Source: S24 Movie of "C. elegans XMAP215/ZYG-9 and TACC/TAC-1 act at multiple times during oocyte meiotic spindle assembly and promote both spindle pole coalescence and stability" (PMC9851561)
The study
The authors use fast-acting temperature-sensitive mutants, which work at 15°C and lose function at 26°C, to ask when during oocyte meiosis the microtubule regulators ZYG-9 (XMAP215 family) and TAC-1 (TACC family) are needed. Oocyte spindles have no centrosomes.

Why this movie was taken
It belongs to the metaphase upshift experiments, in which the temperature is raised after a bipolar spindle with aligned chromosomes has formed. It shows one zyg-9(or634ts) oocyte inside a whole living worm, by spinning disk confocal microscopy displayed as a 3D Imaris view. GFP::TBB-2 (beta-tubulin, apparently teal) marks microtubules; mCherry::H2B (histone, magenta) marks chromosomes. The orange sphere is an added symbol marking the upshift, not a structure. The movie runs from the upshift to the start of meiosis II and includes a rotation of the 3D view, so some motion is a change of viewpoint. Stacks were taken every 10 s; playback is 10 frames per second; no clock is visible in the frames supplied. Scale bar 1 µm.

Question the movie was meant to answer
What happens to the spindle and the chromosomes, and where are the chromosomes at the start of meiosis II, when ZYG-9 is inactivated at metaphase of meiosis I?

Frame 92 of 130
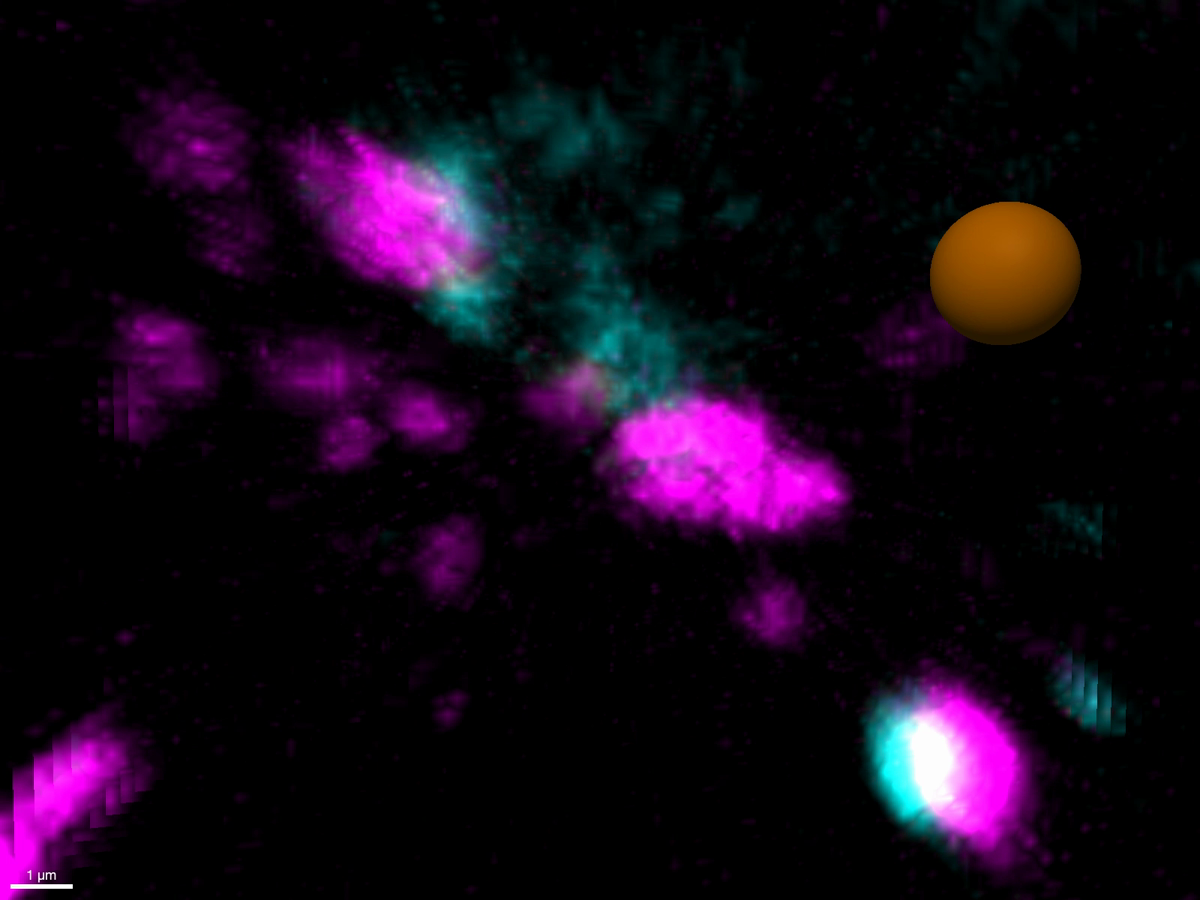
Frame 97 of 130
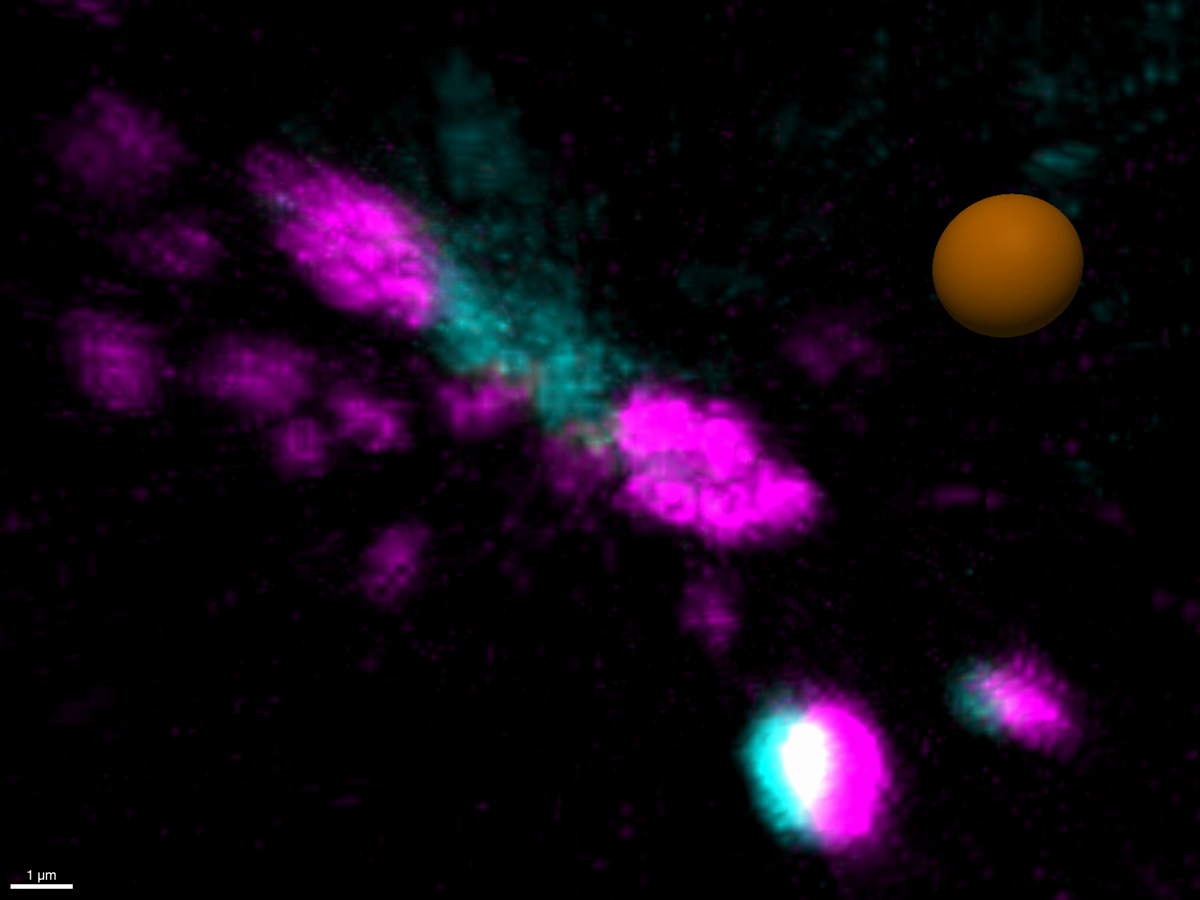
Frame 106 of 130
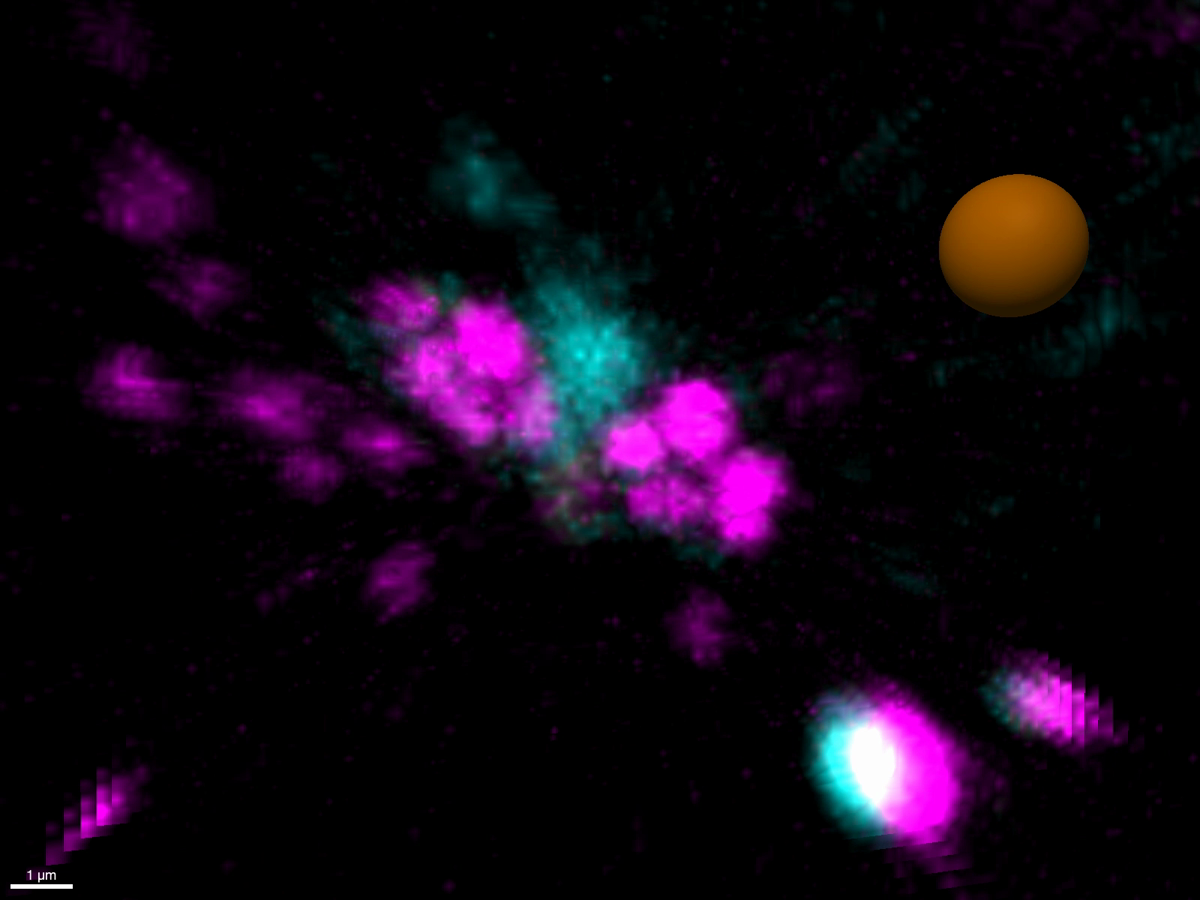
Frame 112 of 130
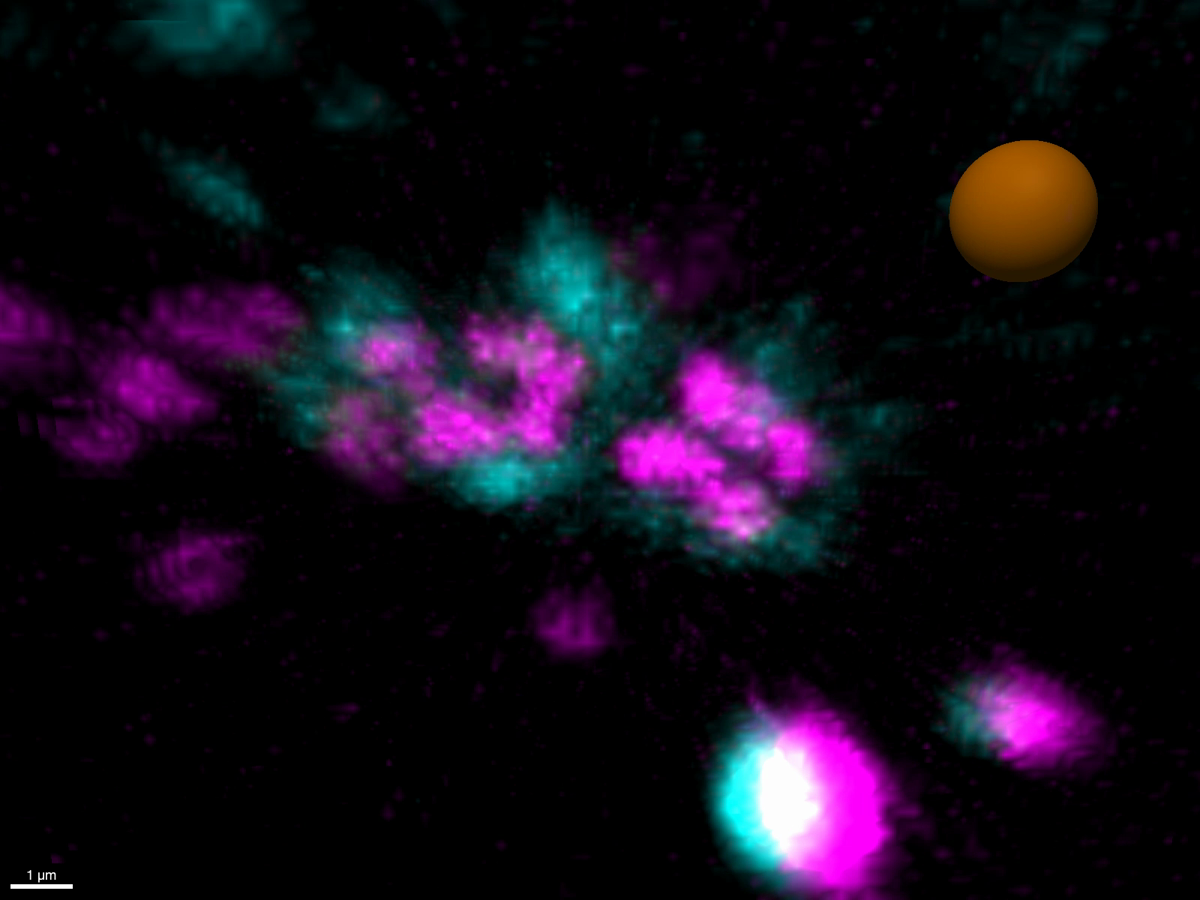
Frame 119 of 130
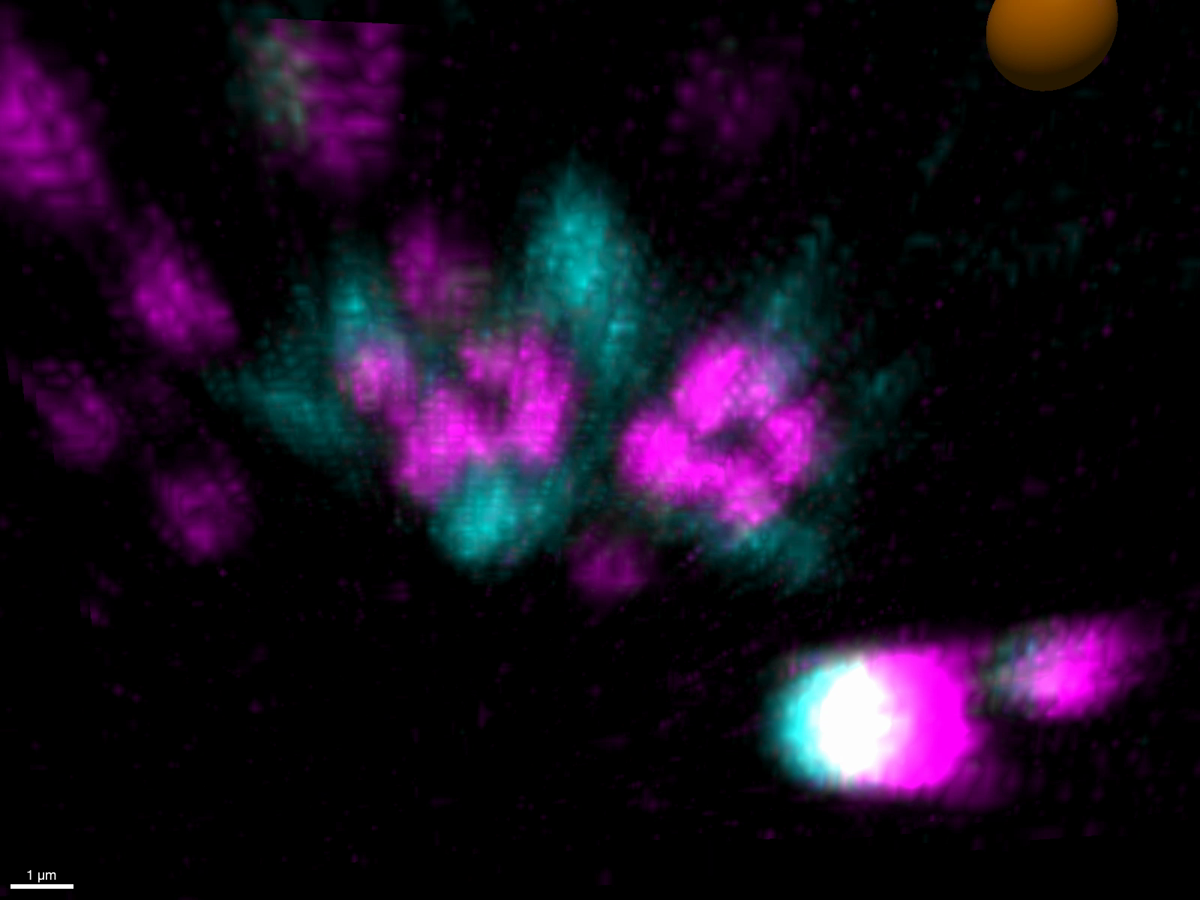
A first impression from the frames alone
Separated chromosome sets move back together just before meiosis II assembly. Frames: the set centres go from about 6.6 µm apart to about 4 µm in roughly 1.5 min, while several neighbouring nuclei keep their spacing. The GFP::TBB-2 band shortens into a wedge touching both sets. In the later rotation the sets stay level and 3.6-4 µm apart, so little of the final distance is hidden in depth and the approach is real. Knowledge: in a normal oocyte one set is lost to a polar body. Inference: a furrow may have started and then regressed, the shrinking array may have pulled the sets in, or the sets may have recoiled passively once separation forces ended. The retreat starts as the chromosomes individualise, so it may be linked to the meiosis II cell-cycle switch.

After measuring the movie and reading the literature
Separated egg chromosomes draw back together before meiosis II
In one worm egg that failed to expel half of its chromosomes, the two separated groups moved back toward each other by about 2.5 µm in about a minute and a half, as microtubule signal rose in the gap between them; what moved them is not known.

Untested first: these movies carry no membrane marker, motor test or cutting test, and no normal oocyte was followed into meiosis II. What moves the chromosomes is therefore not known.

In a normal worm oocyte the first division expels half the chromosomes in a polar body. In this zyg-9(or634ts) oocyte, inactivated at metaphase, none was kept, as the authors state. The question is whether the separated sets really move back together.

In this oocyte they do. Set centres part to a plateau of about 6.4-6.7 µm lasting over two minutes, then close to about 3.9 µm between frames 97 and 106, mostly by movement of the left set. Neighbouring nuclei keep their mutual spacing, although landmarks do shift by 25-63 px and the spacing of two bright bodies is noisy. These changes are too small to explain a 40% fall. The closing rotation, with time apparently stopped, suggests a final 3D distance near 4 µm; its angle was not measured.

The retreat is clear in 2 of 6 movies, counting S24. The second is a tac-1(or455ts) oocyte with failed extrusion, 10.2 to 5.4 µm in 100 s, projected only. S2 may show another, in a different experiment. S1, S20 and S21 end too early to test it.

The first reader suggested a shrinking array, passive recoil or furrow regression. Here tubulin in the gap is low at frames 78-82, then rises about tenfold, starting before the retreat, as chromosomes become distinct and arrays form around both sets. That makes passive recoil unlikely and supports a timing link with meiosis II. It fits new microtubules drawing the sets together, but this ordering comes from one oocyte. In S23 the signal between the sets, labelled ASPM-1, rose mainly after the retreat had begun, which counts against it. I put microtubule pulling at about 45% and furrow regression at about 35%; regression is documented in related mutants and ring collapse in zyg-9.

The paper reports the failed extrusion, not the retreat. S11C appears to stop near frame 80, with the sets apart. Figs 5, 6, S7, S9, S10 and S12 were not opened. The nearest paper, on Ran-GEF, reports failed polar-body chromosomes merging into the second spindle. What is left is a measured time course in one oocyte: a new case of a known kind.

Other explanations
1. A furrow or membrane regresses and returns a set (about 35%; may act together with the first). For: late furrow regression releasing chromosomes is documented after loss of other oocyte spindle proteins, ring collapse is reported for zyg-9, and the S23 lag fits. Against: Fig S11C, at about frame 80, draws both sets inside the cortex line with the right set nearest it, whereas the left set moves. Untested: no membrane marker.
2. Passive recoil or shortening of leftover anaphase array (about 8%). For: frames show faint patches remaining by each set. Against: gap signal is low at frames 78-82 and the plateau lasts over 2 min.
3. Oocyte or uterine deformation, local flow or tilt into depth (about 10%). For: landmarks shift 25-63 px in the same window. Against: two neighbours keep their mutual spacing, and final depth offset looks small.
4. Rendering artefact (about 2%). Against: camera nearly still over frames 97-108, marker sphere drifting slowly.

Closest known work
Nearest: PMC11222656 (opened, passages): with failed first polar bodies after Ran-GEF depletion, and in 1 of 10 no-auxin controls, cortex-bound anaphase I chromosomes merged into the metaphase II spindle, partly by direct observation. Same kind of event. Left as new: a measured time course of re-approach from a plateau of 6-7 µm and of gap tubulin, in one zyg-9 oocyte.
PMC7571700 (opened, passages): in klp-18, furrows pinched, regressed and released chromosomes into the cytoplasm; rings regressed in cls-2 and mei-1. Same outcome, membrane account.
PMC10569601 (opened, passages): zyg-9, klp-7 and cls-2 rings often collapse and regress with failed extrusion. Same gene, ring rather than chromosome distance.
PMC10775986 (opened, passages): spindle bending and extrusion errors; no re-approach found in the passages.
Not opened: PMC11042349, the preprint of PMC11222656.

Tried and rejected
Camera rotation or perspective as the whole cause (unlikely: slow sphere drift, kept neighbour spacing, steady distance through the turn). A purely shrinking tubulin band (unlikely: low gap signal at frames 78-82). Red-channel variation as a measure of individualisation gave nothing (0.22-0.30 throughout, right set partly saturated), so that timing is by eye. S1, S20 and S21 as negative controls: they end too early. Needed but not run or not possible here: membrane or myosin marker, laser cutting, raw 3D centroids, a normal oocyte through meiosis II onset.

